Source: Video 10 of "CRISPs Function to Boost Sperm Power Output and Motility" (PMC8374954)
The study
The authors film sperm from wild-type mice and mice lacking CRISP1, CRISP2, CRISP4 or both CRISP1 and CRISP4, and measure how the tail beats. CRISPs are proteins of the male reproductive tract; CRISP4 surrounds sperm in the epididymis.

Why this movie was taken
It belongs to the tests in which purified recombinant CRISP protein is added to sperm in vitro. It shows a sperm from a wild-type mouse of the Crisp4 colony after exposure to 1 µM recombinant mouse CRISP4. Sperm came from the cauda epididymis and were kept in TYH medium with BSA, so that heads stick to the glass while the tail is free, at 25°C. Single panel, high-speed dark-field imaging, no fluorescent marker: brightness is scattered light. Stated recording rate 400 frames per second; the file has 1000 frames but only about 500 distinct, so its exact time step is unsure. No printed clock or scale bar; stated field 166.4 × 166.4 µm (0.325 µm per pixel). Identified from file name and caption; the frames carry no labels.

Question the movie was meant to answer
How does the tail of a wild-type sperm beat after recombinant CRISP4 is added, and does the added protein change the beat?

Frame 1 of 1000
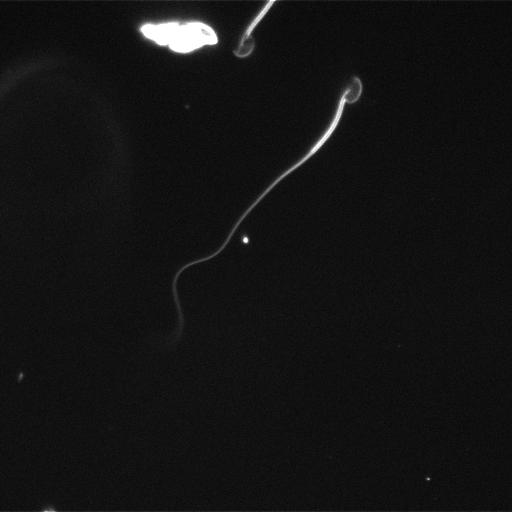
This is a mouse sperm, with the head and midpiece of a second one nearby, whose tail is an engine built around a 9+2 axoneme. Dyneins slide neighbouring doublet microtubules, and because the doublets are anchored at the head, sliding becomes bending that normally travels toward the tip. The hooked head appears as a thin outline. The midpiece, about 21 µm long, scatters light most strongly, as expected from its mitochondrial sheath and thick outer dense fibres. The principal piece then dims as those fibres and the fibrous sheath taper. In other work, bicarbonate-stimulated cAMP/PKA signalling sets beat rate, while calcium entry through CatSper shapes bend asymmetry. CRISP1 has been reported to inhibit CatSper and CRISP4 to inhibit TRPM8 (PMC6277452), so added CRISP4 could plausibly act through calcium, though nothing here reports calcium.

The experiment asks whether extra CRISP4 alters the beat of a sperm that already met it in the epididymis. This movie has no untreated comparison.

The flagellum holds several alternating bends: a shallow arc through the midpiece, a gentle counter-bend beyond it, and tighter curves distally. This fits a beat caught mid-cycle, with the more flexible distal tail curving most. The faint tip has probably left the focal plane. One frame cannot yet show beating, its frequency or whether the head is firmly stuck.

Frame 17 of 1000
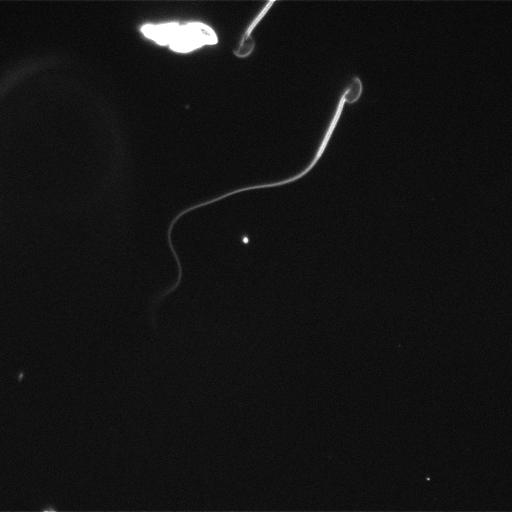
The flagellum is actively beating: it passes bends from base to tip, as sliding between doublets is handed along the axoneme. The bend beyond the counter-bend travels roughly 25 µm outward and tightens as it reaches thinner, more flexible tail. The opposite bend ahead of it also moves distally, while the outermost one fades near the tip, probably partly from leaving focus.

At the base, the midpiece keeps its arc for most of the interval, then straightens late as that curvature gathers into a sharper bend just past the midpiece-principal piece junction. This probably reflects dynein activity switching between opposing sides of the axoneme, with the stiff midpiece recoiling elastically, though neither is seen directly.

The head neither shifts nor turns, so it is held to the glass and the beat bends the tail rather than propelling the cell. No full cycle has been completed, so neither beat frequency nor a CRISP4 effect can be judged. The wave advances about 1.6 µm per file frame, but the uncertain time step prevents a speed in real time.

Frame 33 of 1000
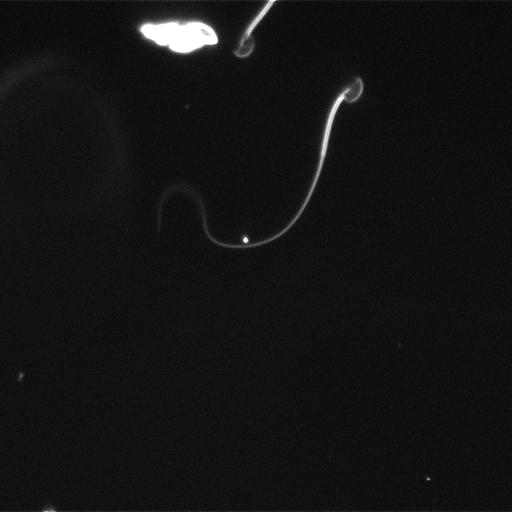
The axoneme is now starting the opposite half of its beat at the base while the previous bend runs down the principal piece. The proximal midpiece, straight at the last note, curves the opposite way, deepening until now. This strengthens the case for dynein switching between opposing doublets: elastic recoil alone would tend to stop near the resting shape, although that shape could itself be curved.

The bend that formed past the midpiece-principal piece junction travels at least 20 µm outward and broadens into a deep U, its leading edge sharpest where the tail thins. The counter-bend ahead of it tightens into a distal hook, while the outermost bend runs off the tip. The hook's fading probably means the tail leaves the focal plane.

The head rocks slightly, so its attachment holds but is not fully rigid, a small correction. The base has reversed without yet returning to its starting phase, so beat frequency and any CRISP4 effect remain undetermined.

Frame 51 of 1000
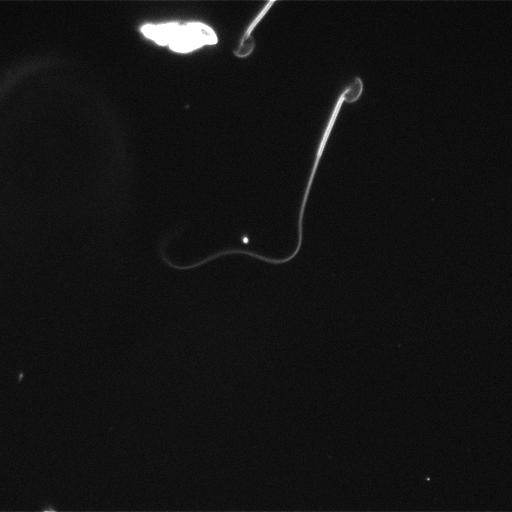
The axoneme is completing its reversed half-beat at the base, but its bends are not simply relayed outward one by one. The midpiece keeps deepening its reverse curve for most of the interval, from about 22° to nearly 40°, then straightens quickly at the end as that curvature shifts, shallower, into the proximal principal piece. This slow build and fast release fits periodic dynein switching, although the forward arc earlier looked more like a hold than a build.

Meanwhile the broad U splits. Its proximal part sharpens into a tight bend roughly 55 µm from the head and moves outward, its distal part continues toward the tip, and a new counter-bend opens between them. This bend may be partly passive: in dynein-inhibited rat sperm, imposed bending forces sliding that produces a counter-bend farther along. Viscous drag or local dynein activity could also contribute.

The outermost hook fades at the tip. The base still has not regained its starting phase, so any CRISP4 effect remains unjudged. The second sperm nearby keeps its visible head and midpiece motionless.

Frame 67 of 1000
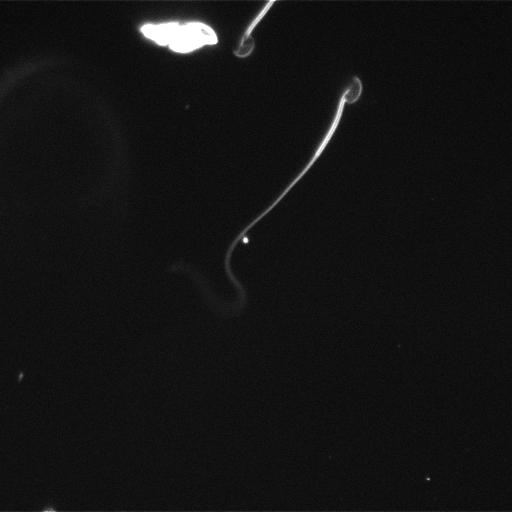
The axoneme has begun a new half-beat at the base, in the sense opposite to the last one and matching the first note's arc. The midpiece passes through straight, takes up most of this curvature quickly, then deepens only slowly. This build-then-hold pattern again fits dynein activity alternating between opposing doublets. The base has thus come round about once. Successive straightenings were roughly 34 file frames apart, giving a provisional cycle of 65–70 frames, or about 6 Hz at 400 fps (12 Hz if every frame is duplicated).

The released reverse bend runs 20–25 µm down the principal piece and tightens, and the sharp bend ahead travels a similar distance. Bends here are relayed as a train, and the counter-bend that opened earlier also moves tipward. The distal tail blurs progressively, probably lifting out of focus in a beat that is not strictly planar. The tail sweeps past a stationary particle without disturbing it, probably at another depth. One cycle without an untreated control says nothing about CRISP4.

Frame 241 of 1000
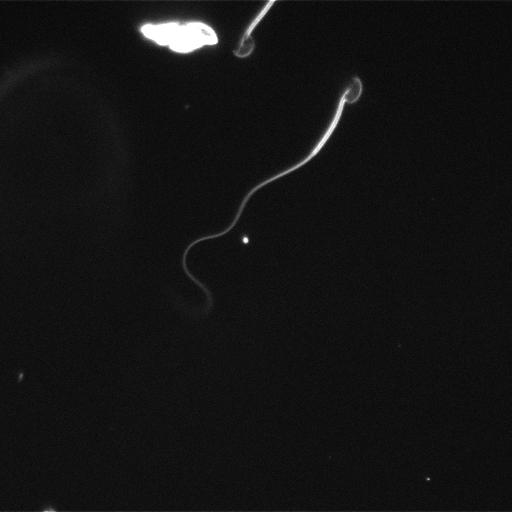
The axoneme runs a slow swing at the base and a faster train of bends farther out. The midpiece alternates forward arc and reverse curve in cycles of about 80 file frames, roughly 5 Hz at 400 fps (10 Hz if every frame is duplicated), slower than I estimated from two equal half-beats. Reverse curves last about 28–36 frames and forward arcs about 50. Beyond roughly 40 µm from the head, a new bend of the same sense sets off about every 20 frames, around four per base swing. The splitting of the broad U belongs to this train, so it is part of the waveform rather than a one-off disturbance.

One base reversal nearly fails to matter. Near frame 150 the midpiece drops a shallow forward arc, passes barely beyond straight, then rebuilds a deeper forward arc instead of reversing. Opposing dynein sets probably compete, and the reverse set did not take over; that is a guess, because dynein activity is not reported here.

The distal tail sharpens and blurs in time with the beat, supporting an out-of-plane component rather than focus drift. The head stays anchored. Without an untreated control, this waveform cannot reveal CRISP4's effect.

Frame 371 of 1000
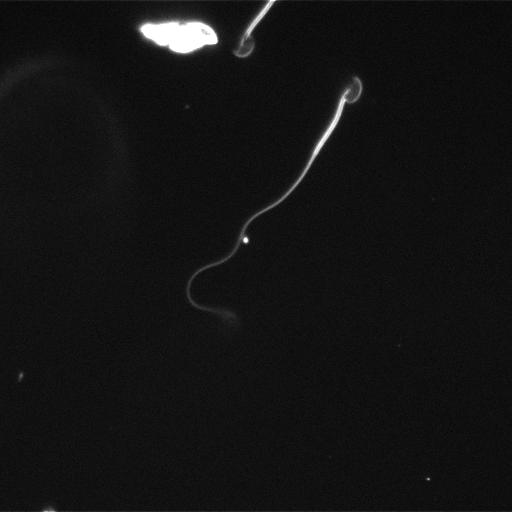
The axoneme still drives the same tipward bends, but its base now swings faster. The midpiece takes up a reverse curve for 32 file frames, a forward arc for 28, then a reverse curve for 40. It has since built another forward arc, which peaked about 10 frames ago at roughly 20°, and is now letting it go; its shallowness is an arc being released, not one slow to form.

My 83-frame period therefore does not hold. Base cycles here last about 60–68 frames, roughly 6–7 Hz at 400 fps (12–13 Hz if every frame is duplicated), mainly because the forward arcs last about 30 frames instead of 50. If curvature or internal force triggers dynein switching, as some models propose, an arc that builds quickly would also end sooner; that is a guess here.

The principal piece keeps its own quicker train, with a new bend of the same sense about every 21 frames, so the U splits again. Between about frames 267 and 303 the whole field is jolted several times, neighbour and particles included, and the beat carries on through it. The head stays anchored, and no CRISP4 effect can be inferred.

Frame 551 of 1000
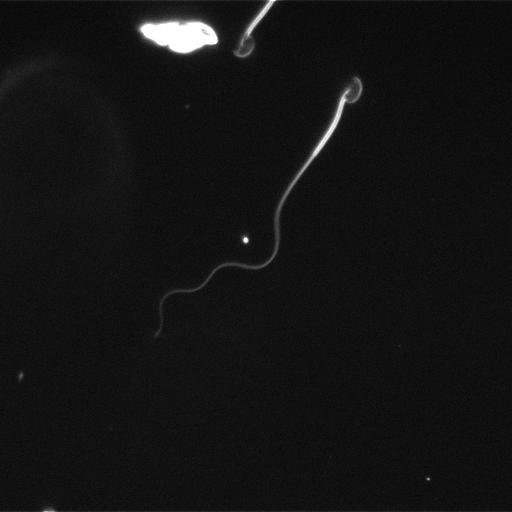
The axoneme keeps up its alternating drive without tiring, though its cycle length keeps changing. Successive base cycles, counted from one forward onset to the next, take about 64, 54 and 76 file frames. The short one has a forward arc of only 18 frames. In the latest cycle the midpiece gives up its forward arc, reverses, and returns to straight after about 42 frames, the longest reverse dwell so far. The new forward arc is just forming.

The splitting of bends is not confined to the broad U, and it is not tied to one base switch. Beyond about 40 µm from the head, a new bend of the same sense appears about every 18 frames, three or more per base swing, so counter-bends open whether the midpiece is arched, straight or reversed. The flexible principal piece probably generates bends of its own through local dynein activity, as well as feeling sliding transmitted from the base.

The midpiece bends moderately both ways, about 20–30° forward and 30–35° in reverse, with no shift toward the deep, one-sided bends typical of hyperactivated mouse sperm. Without a control, that stability cannot reveal CRISP4's effect.

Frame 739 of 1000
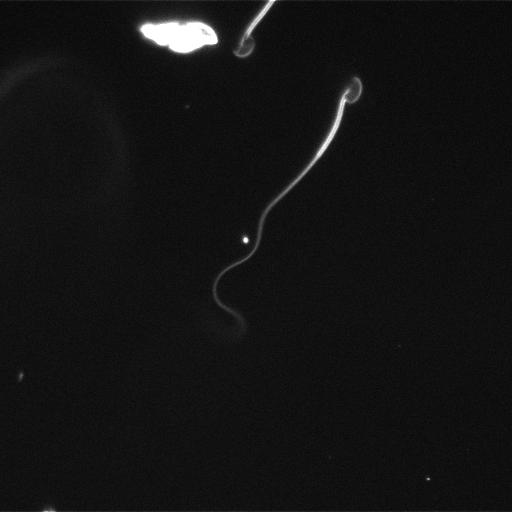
The axoneme is still producing the same alternating beat, with base cycles of about 58–64 file frames. The midpiece drops a forward arc that lasted only 18 frames, stays in reverse for about 42, then takes up the forward arc now deepening. Reverse dwells in this stretch run from 30 to 42 frames, so that side is not fixed either; here a brief forward arc and a long reverse came together.

The base and distal tail do not return together. The distal principal piece nearly regains its shape after about 58 frames, while the midpiece needs closer to 66. The proximal principal piece, almost straight one beat ago, now carries an extra bend about 50 µm from the head. The reason is visible in the train itself: bends of the same sense leave this region about every 21 frames, roughly three per base swing but not locked to it. Dynein switching is therefore probably coordinated locally by sliding and bending, rather than dictated by a rigid clock at the base.

The head stays anchored and bending shows no lasting decline or hyperactivated-like shift, but without an untreated control this steadiness says nothing about CRISP4.

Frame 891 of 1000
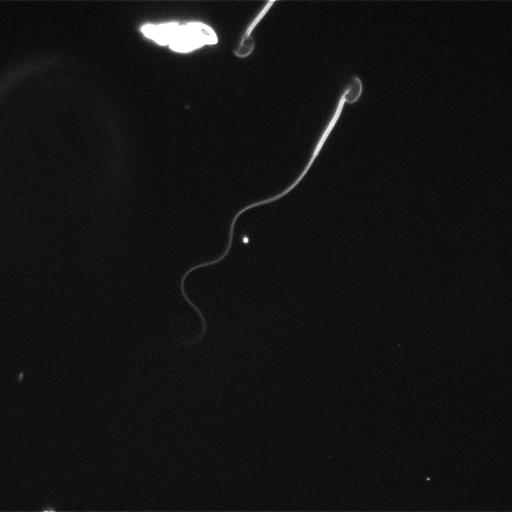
The axoneme keeps the same alternating beat, and its latest cycle is quicker than the one before. The first runs about 74 file frames between reverse onsets, with a 42-frame reverse and a 32-frame forward arc. In the second the midpiece holds the reverse curve for about 32 frames, then builds and gives up a forward arc within about 26, reaching nearly straight again now. Both halves shorten, so the variation does not sit in the forward half alone.

The latest cycle takes about 58 frames, roughly 7 Hz at 400 fps (14 Hz if every frame is duplicated). Quick and slow cycles have alternated before, so this looks like fluctuation rather than the start of a steady quickening.

The principal piece continues to launch bends of one sense about every 18 frames, some while the midpiece is arched and others as it straightens. Base and distal tail are only loosely coupled, probably because dyneins respond to local sliding and bending as well as to the base. Bending shows no hyperactivated-like shift, and without an untreated control the quicker cycle cannot be credited to CRISP4.

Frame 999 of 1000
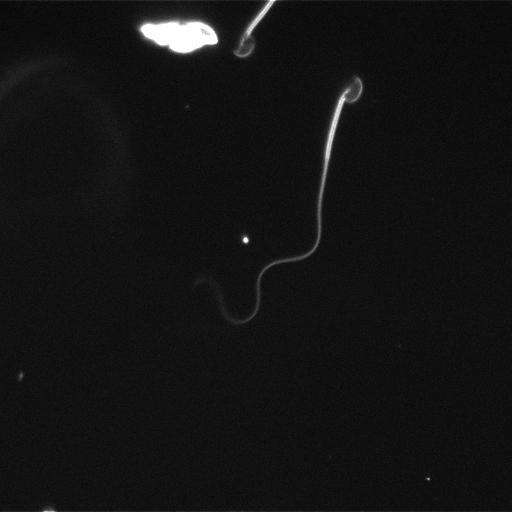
The base loses a half-beat here while the distal tail keeps bending. The midpiece first holds a reverse curve for about 46 file frames, reaching about 40°, then passes only 3° beyond straight for a few frames. No forward arc forms: it falls back to a shallow reverse, nearly straightens once more, and builds a second deep reverse curve over about 20 frames, which it is now letting go. This mirrors the reversal that failed near frame 150, now on the opposite side, and probably means the forward dynein set did not take over.

The two deep reverse curves are about 68 frames apart, so the slow swing keeps its usual spacing. The principal piece meanwhile launches bends of one sense every 18–30 frames, slower toward the end than before, about 14 Hz at 400 fps (28 Hz if every frame is duplicated). Its bends no longer match the base one for one, as through most of the movie. In tethered human sperm, a second harmonic of the beat makes bending asymmetric in time and turns the cell (PMC5680276); whether this looser mixture is related is a guess.

The beat stays vigorous and the head stays anchored to the end. Whether CRISP4 alters it requires untreated sperm.

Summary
A mouse sperm tail beats because dyneins slide axonemal doublets anchored at the head, and sliding becomes bends that travel tipward. This sperm keeps its head on the glass, rocking slightly, and beats through all 1000 file frames (2.5 s at 400 fps, or 1.25 s if every frame is duplicated). It runs two rhythms. The midpiece swings slowly between a forward arc (frames 1, 241) and a reverse curve (frames 33–45), probably as dynein activity switches sides. Fifteen reverse swings average about 68 frames apart, near 6 Hz (12 Hz if duplicated), with intervals from about 52 to 78 frames and no steady acceleration.

Beyond about 40 µm from the head, bends of one sense arise about every 20 frames, roughly three per base swing, and run tipward at about 1.9 µm per frame, tightening in the thinner tail. Twice a base switch fails: near frame 151 a reversal is abandoned, and near frame 939 a forward arc never forms. Midpiece bending is as large late as early; on a few late reverse swings (about frames 711, 919, 989) its end leans some 5–10° further, perhaps through head rocking.

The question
The movie answers the question partly. It shows how this sperm beats after CRISP4: sustained, tipward, irregularly timed bending of moderate midpiece amplitude, with both bend directions used and no lasting hyperactivated-like shift (frames 1, 51, 241, 739, 999). It does not show whether CRISP4 changed the beat. The sperm is never seen before exposure, and it probably met native CRISP4 in the epididymis. Among the study's other movies, one untreated Crisp4 wild-type sperm beats at a single rhythm from base to distal tail, whereas a Crisp1 wild-type sperm given CRISP1 also shows a quick distal train, and a Crisp4-null sperm given CRISP4 does not. One cell per condition cannot separate treatment from normal variation, and wild-type tethered mouse sperm vary widely in cycle time (PMC8159377). Absolute frequency is uncertain, but two treated sperm filmed in the same format, with stated rates of 7.2 and 7.5 Hz, swing every 60–72 and 62 file frames, which favours about 6–7 Hz here over the doubled value. Many matched untreated, vehicle-treated and Crisp4-null sperm would be needed.

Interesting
First, reverse dwells were the steadier half, 28–46 frames (mean 36), while forward dwells ranged from 50 down to 18 and nearly vanished once. Opposing dynein sets may switch at different thresholds. I am moderately sure of the pattern, but not of the cause. Curvature tracking over many cells, with varied viscosity or calcium, would test it.

Second, the principal piece bends about three times per base swing throughout, slowing near the end, and is only loosely tied to the base. Local dynein activation, or sliding transmitted along the axoneme, could sustain it. I am fairly sure of the quick train, not of its origin. Fourier analysis along many tails, and locally blocking dynein in demembranated, reactivated sperm, would help.

Third, a neighbouring sperm shows a motionless head and midpiece in the same medium. It may be dead, damaged or quiescent; its distal tail is unseen, so I am unsure. A viability dye and cAMP or bicarbonate stimulation would distinguish these, and counting such cells with and without CRISP4 would test for a treatment effect.

